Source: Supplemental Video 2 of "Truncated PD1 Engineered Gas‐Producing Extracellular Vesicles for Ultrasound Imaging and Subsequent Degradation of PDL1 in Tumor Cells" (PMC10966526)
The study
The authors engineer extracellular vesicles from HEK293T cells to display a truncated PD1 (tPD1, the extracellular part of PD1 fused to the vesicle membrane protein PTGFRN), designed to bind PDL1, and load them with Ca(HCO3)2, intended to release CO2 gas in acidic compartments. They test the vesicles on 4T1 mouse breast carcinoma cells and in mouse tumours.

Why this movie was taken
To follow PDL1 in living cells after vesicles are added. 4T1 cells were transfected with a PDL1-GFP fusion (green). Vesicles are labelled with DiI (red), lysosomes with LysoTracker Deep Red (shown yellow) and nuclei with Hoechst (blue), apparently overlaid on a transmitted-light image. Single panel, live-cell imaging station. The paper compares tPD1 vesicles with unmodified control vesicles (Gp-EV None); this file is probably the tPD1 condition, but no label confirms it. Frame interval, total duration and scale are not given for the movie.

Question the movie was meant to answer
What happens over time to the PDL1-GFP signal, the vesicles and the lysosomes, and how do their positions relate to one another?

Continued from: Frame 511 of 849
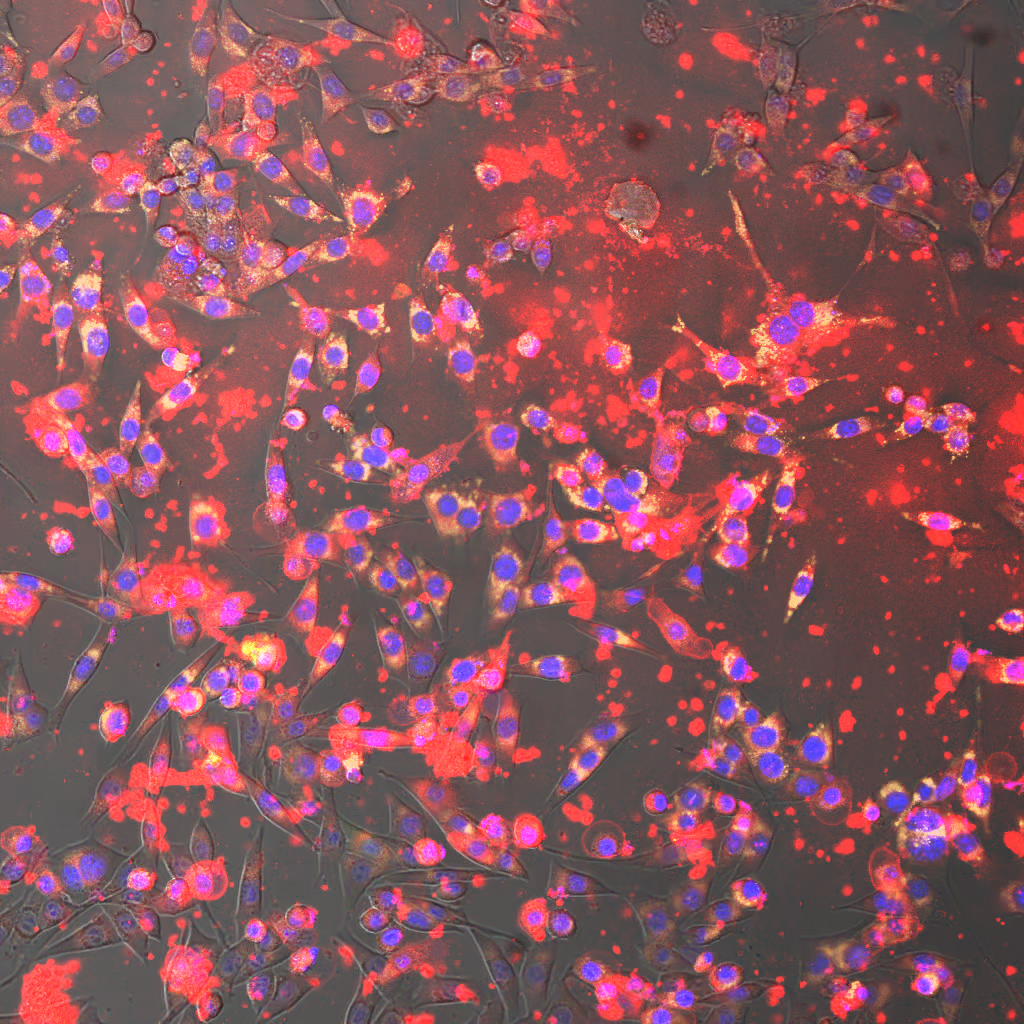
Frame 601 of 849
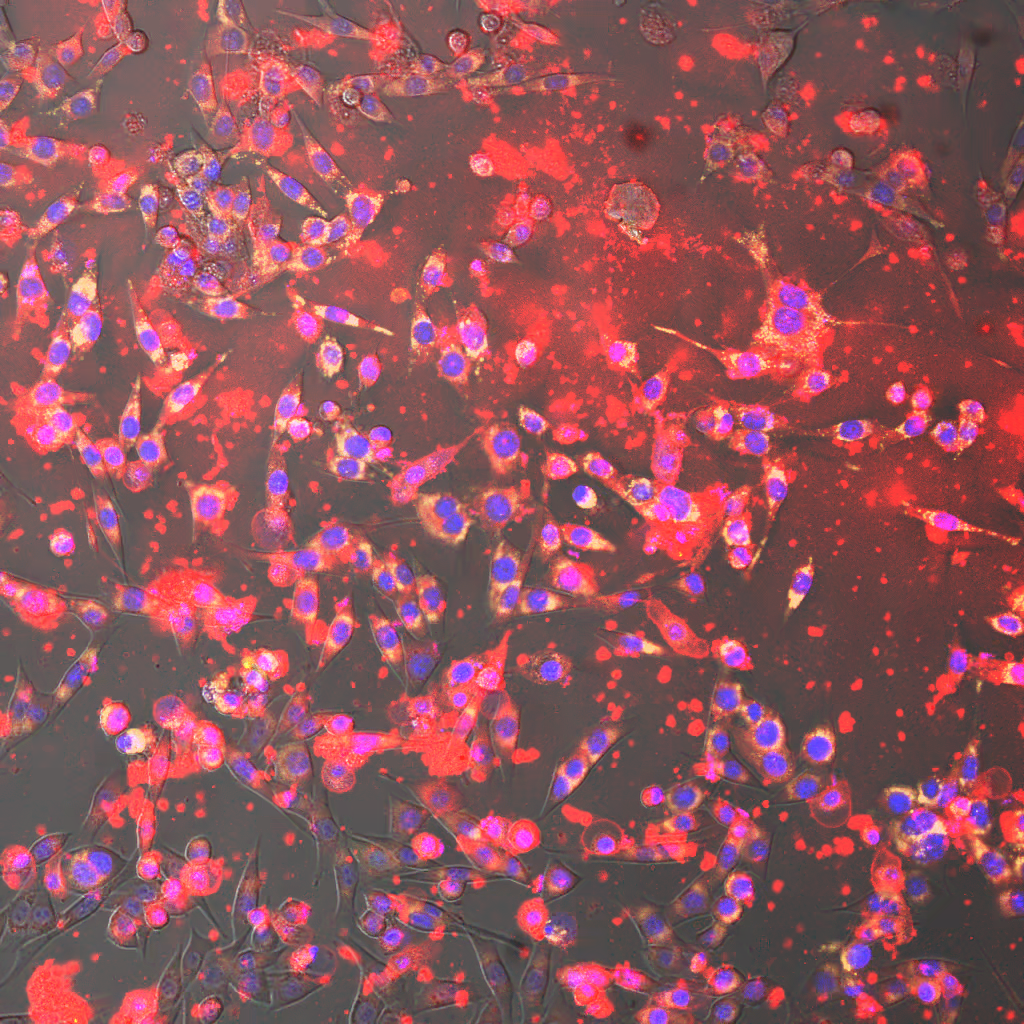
The PDL1-GFP remnant breaks up again instead of maturing into a lasting store. Its compact yellow patch on the rounded, DiI-rich cell weakens early, then shrinks to a few specks, while the lower yellowish patch fades almost completely. The gathering noted earlier was therefore transient. Degradation or acid quenching inside a neighbour could cause the loss, as could debris dispersal, cell rotation or focus.

Cells without visible PDL1-GFP are now probably dying nearby. Late in the interval, a rounded cell with a ragged, blebbing edge appears just below this group and becomes a compact body with a whitish mass beside its nucleus. Another bright, round cell at the group's edge is replaced by granular blebs, and a similar compact cell appears by the central cluster. The whitish signal may be crowded LysoTracker and DiI in shrunken cytoplasm, so it shows neither PDL1 delivery nor CO2 release.

The long-process cell retracts that process further but keeps abundant LysoTracker puncta, as do most attached cells, so lysosomal acidity persists beyond the dying cells.

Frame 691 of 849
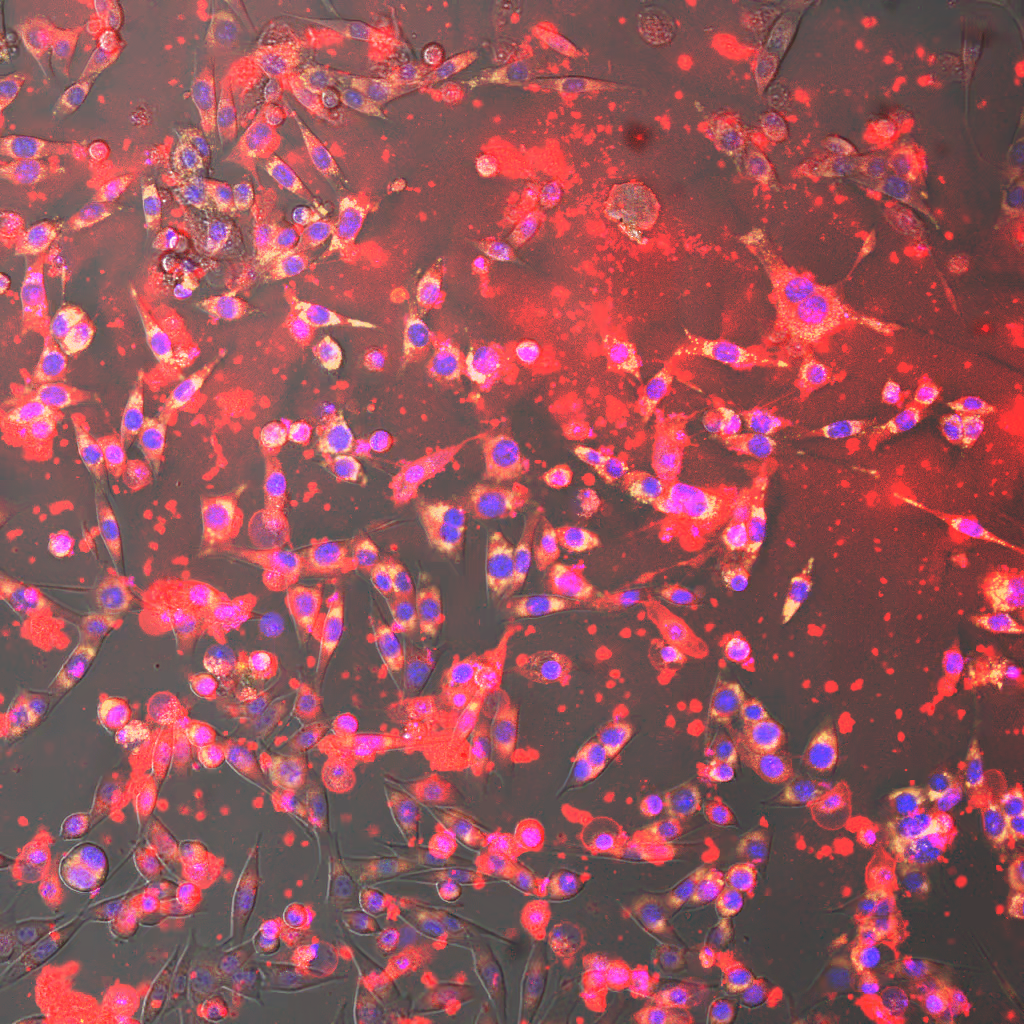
Vesicle-rich cells continue to die, and the PDL1-GFP remnant thins to the limit of detection. Among the rounded cells that held it, a small mixed patch and dull, granular GFP-tinged specks remain visible until late in the interval, then only traces are left. Degradation, quenching, rotation or dispersal of debris could each explain this. Beside it, one rounded cell swells early into a pale Hoechst disc next to a granular mass and stays that way, the same form the lower PDL1-GFP cell took earlier, which suggests lysis.

The compact cell by the central cluster quickly turns granular, then shrinks to a small DiI-bearing body, while the whitish mass beneath the remnant group becomes a granular patch. Both support the earlier reading of death. Near the culture's right edge, another DiI-bearing cell rounds up, then leaves granular DiI and probable LysoTracker signal without a clear nucleus, either by breaking up or by detaching. None of these cells showed PDL1-GFP, and no gas is identifiable.

Spindle cells and the long-process cell keep moving with plentiful LysoTracker puncta, so lysosomal acidity survives in many cells despite prolonged vesicle contact.

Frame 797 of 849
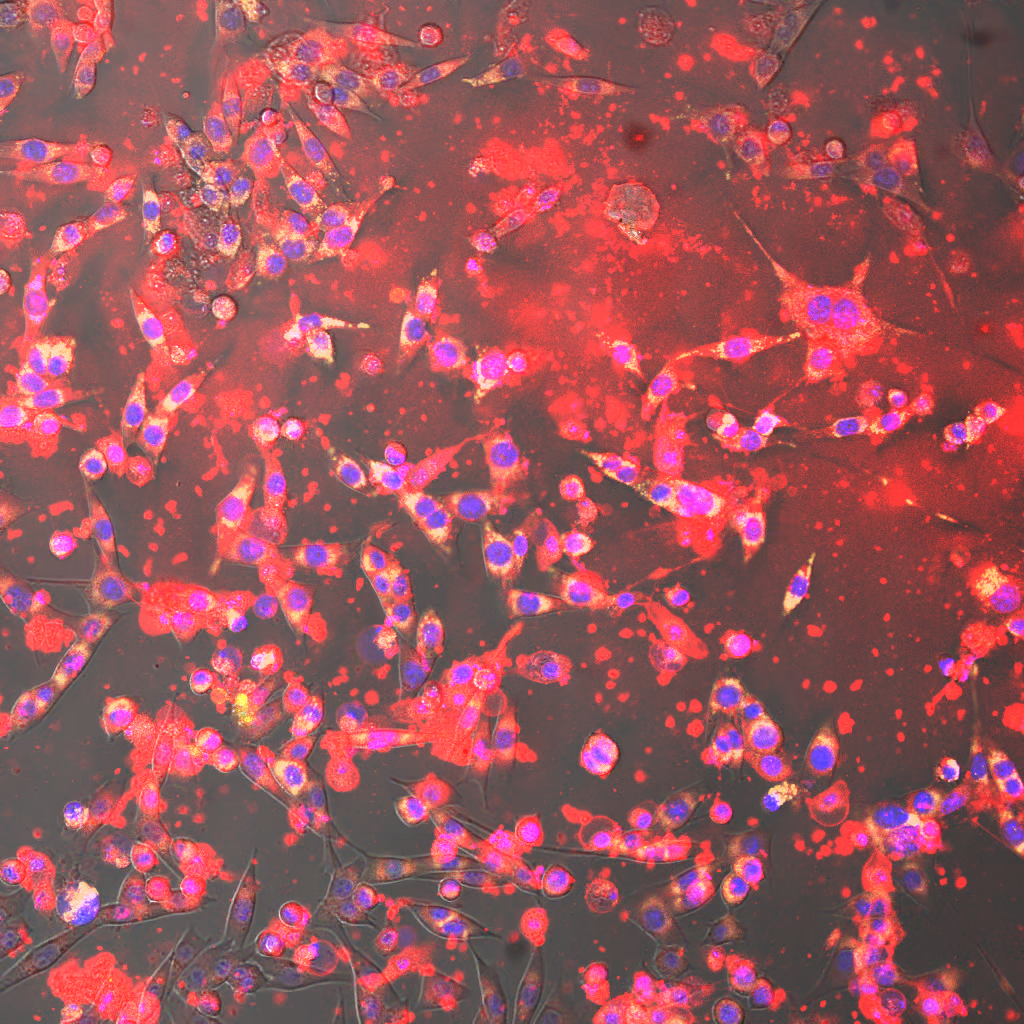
PDL1-GFP debris probably becomes readable again. The last traces disappear by about frames 711–731, then a bright, speckled mixed patch appears in one image step at 741, just below the rounded cells that held the upper remnant, and persists. Its GFP share is higher than in most lysosomes of GFP-negative cells, so retained PDL1-GFP is likelier than LysoTracker alone. Debris rotating or moving into focus, or recovery from acid quenching, could reveal it. It does not establish vesicle-driven delivery to lysosomes.

Vesicle-exposed cells without visible PDL1-GFP continue to fail selectively. Near the central cells, one collapses into a whitish mass beside its nucleus, then a pale, swollen Hoechst-positive disc replaces the compact nucleus. This suggests membrane failure and lysis, but not its cause; no gas is identifiable. The large round cell at the lower left develops a similar mass.

A spindle-shaped body with at least three nuclei, either one multinucleate cell or cells pressed together, rounds up and stays round. No clear chromosome separation follows, so detachment, cell-in-cell contact or an attempted mitosis remain possible. The long-process cell regrows a thin process, so it remains motile, though its LysoTracker puncta look less distinct.

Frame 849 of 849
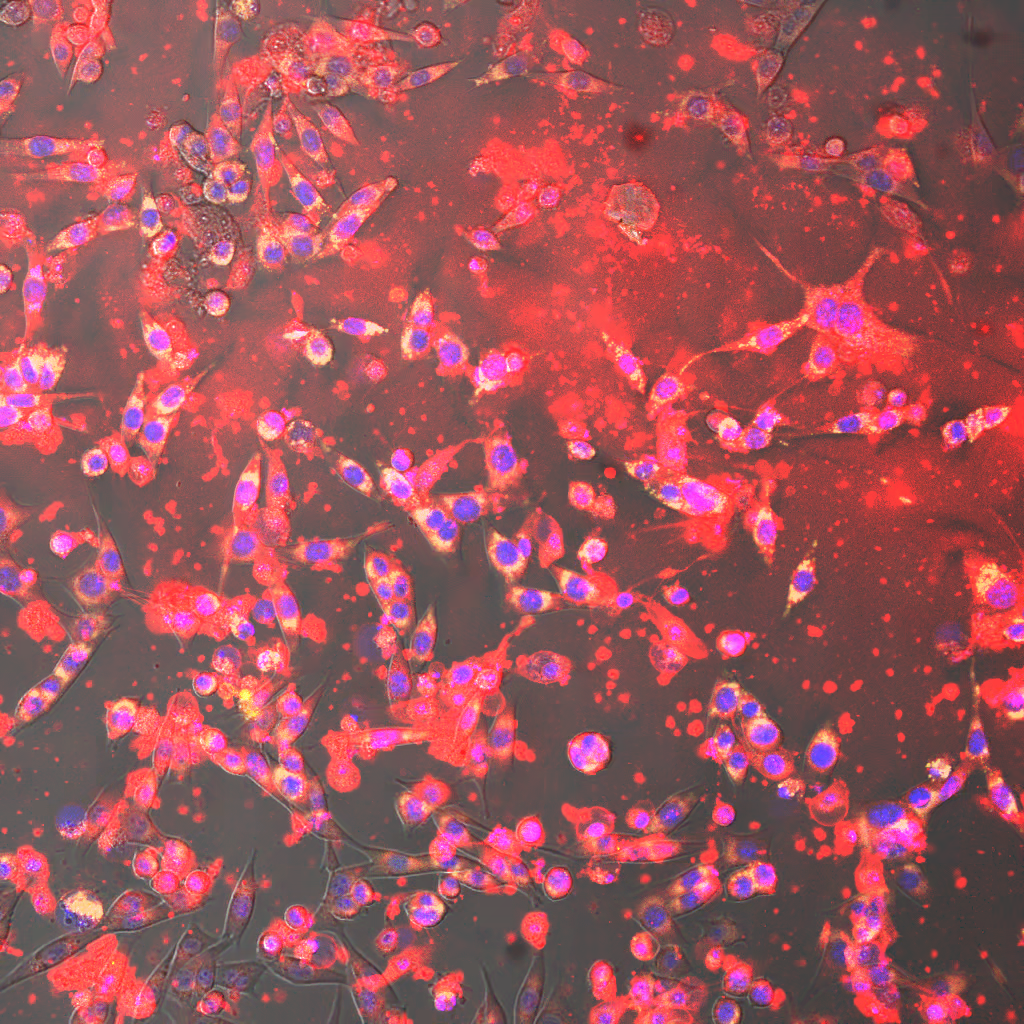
Some vesicle-exposed cells are still dying, and at least two probably lyse. At the right edge, a compact Hoechst-positive body turns ragged midway, then becomes a faint, swollen disc beside DiI-bearing debris; a compact nucleus at the lower left ends the same way. Nearby, the large rounded cell quickly loses most of its nuclear signal but keeps its whitish mass. LysoTracker trapped by acid should leak from ruptured lysosomes, so this mass may be dye bound to debris rather than working lysosomes. No gas is identifiable.

The mixed patch near the DiI-bearing group persists without spreading, so it may be retained PDL1-GFP, though its compartment stays unresolved. The rounded multinucleate body smooths but does not divide. The elongated former PDL1-GFP cell is probably still attached, with only a trace of GFP. Spindle cells keep moving with perinuclear LysoTracker.

Overall, DiI now overlies about nine nuclei in ten, partly as out-of-focus haze, yet LysoTracker area is about what it was near frame 121. PDL1-GFP fell abruptly in two cells that bled into blebs and debris, and gradually in one that survived. Vesicle-driven degradation remains unproven here, especially without a control.

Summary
PDL1 normally cycles between the tumour cell surface and endosomes; tPD1 vesicles are meant to bind it, enter with it and release CO2 in acidic lysosomes. At frame 1, most DiI-labelled material lies between 4T1 cells as aggregates, LysoTracker marks acidic perinuclear lysosomes, and only three cells clearly express PDL1-GFP. The aggregates settle and some adhere by about frames 31–71; later, crawling cells pull some apart (329–421). DiI overlies about 2% of nuclei at the start, over half by frame 501 and about 90% at the end, through adhesion, uptake, dye transfer and some out-of-focus haze.

The two compact PDL1-GFP cells form GFP-rich blebs from about frame 101. They lose most GFP abruptly, the lower by frame 201 and the upper at 211. The lower then swells into a pale, DiI-rimmed Hoechst disc (211–301), so it probably lyses. The elongated cell differs: its PDL1-GFP fades gradually, most clearly at frames 71–111, while it stays attached and probably survives to the end. Remnants then come and go among DiI-rich neighbours, with mixed patches strongest near frames 471–481 and again from 741. From about frame 571, several cells without visible PDL1-GFP also die, some by the same swelling, yet many attached cells keep acidic lysosomes and move to the end.

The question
The movie answers this partly. DiI association with cells rises throughout, and LysoTracker area stays nearly level from about frame 121 to the end, so there is no general loss of lysosomal acidity. PDL1-GFP falls in all three expressing cells. In two, it falls as they bleb and break up (101–221), so bleb shedding or rupture explains the loss at least as well as lysosomal degradation. In the elongated cell it falls without visible death and with DiI touching the cell, which is the pattern closest to the intended effect; bleaching, dilution, focus and normal turnover remain alternatives. Overlap appears in the lower cell from about frame 41, peaks near 91 and then fluctuates. The later patches have a higher GFP share than most lysosomes, so they are probably GFP debris mixed with DiI or LysoTracker. No PDL1-GFP is seen passing into distinct lysosomes, and no gas is identifiable. In the paper's other movie, whose condition is not labelled here, one clear PDL1-GFP cell keeps a GFP rim to about frame 421, then whitens abruptly beside a GFP-filled blister, so loss with cell failure is not confined to this file. Three expressing cells, unresolved single vesicles and no identified control leave tPD1-driven degradation unproven.

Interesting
The two brightest PDL1-GFP cells bleb before most neighbours (101–181), while the dimmer one survives. High PDL1 could concentrate vesicles there, or transfection and overexpression could be toxic. The timing is clear; the cause is very uncertain with three cells. Compare GFP-only, PDL1-GFP and a PDL1 mutant unable to bind PD1, with control or tPD1 vesicles and a caspase reporter.

GFP remnants gather on a DiI-rich neighbour (421–481), thin, nearly vanish by 711–731 and probably reappear at 741. Tumour cells may be engulfing debris, which would move PDL1 between cells. I am moderately unsure, because focus or LysoTracker could mimic this. Mix PDL1-GFP cells with membrane-labelled recipients, block phagocytosis, and image in three dimensions.

Some rounded cells carry thin, DiI-outlined blisters (511) and others swell into pale Hoechst discs (221–301, 641, 771), while neighbours keep moving. Local vesicle dose, light damage or membrane weakness could decide which fail. The swelling is clear; the cause is a guess. Test with an impermeant DNA dye, vesicles without bicarbonate, free DiI, which can stain cells without vesicle uptake (other lipophilic dyes transfer without vesicles, PMC5699187), and lower illumination.

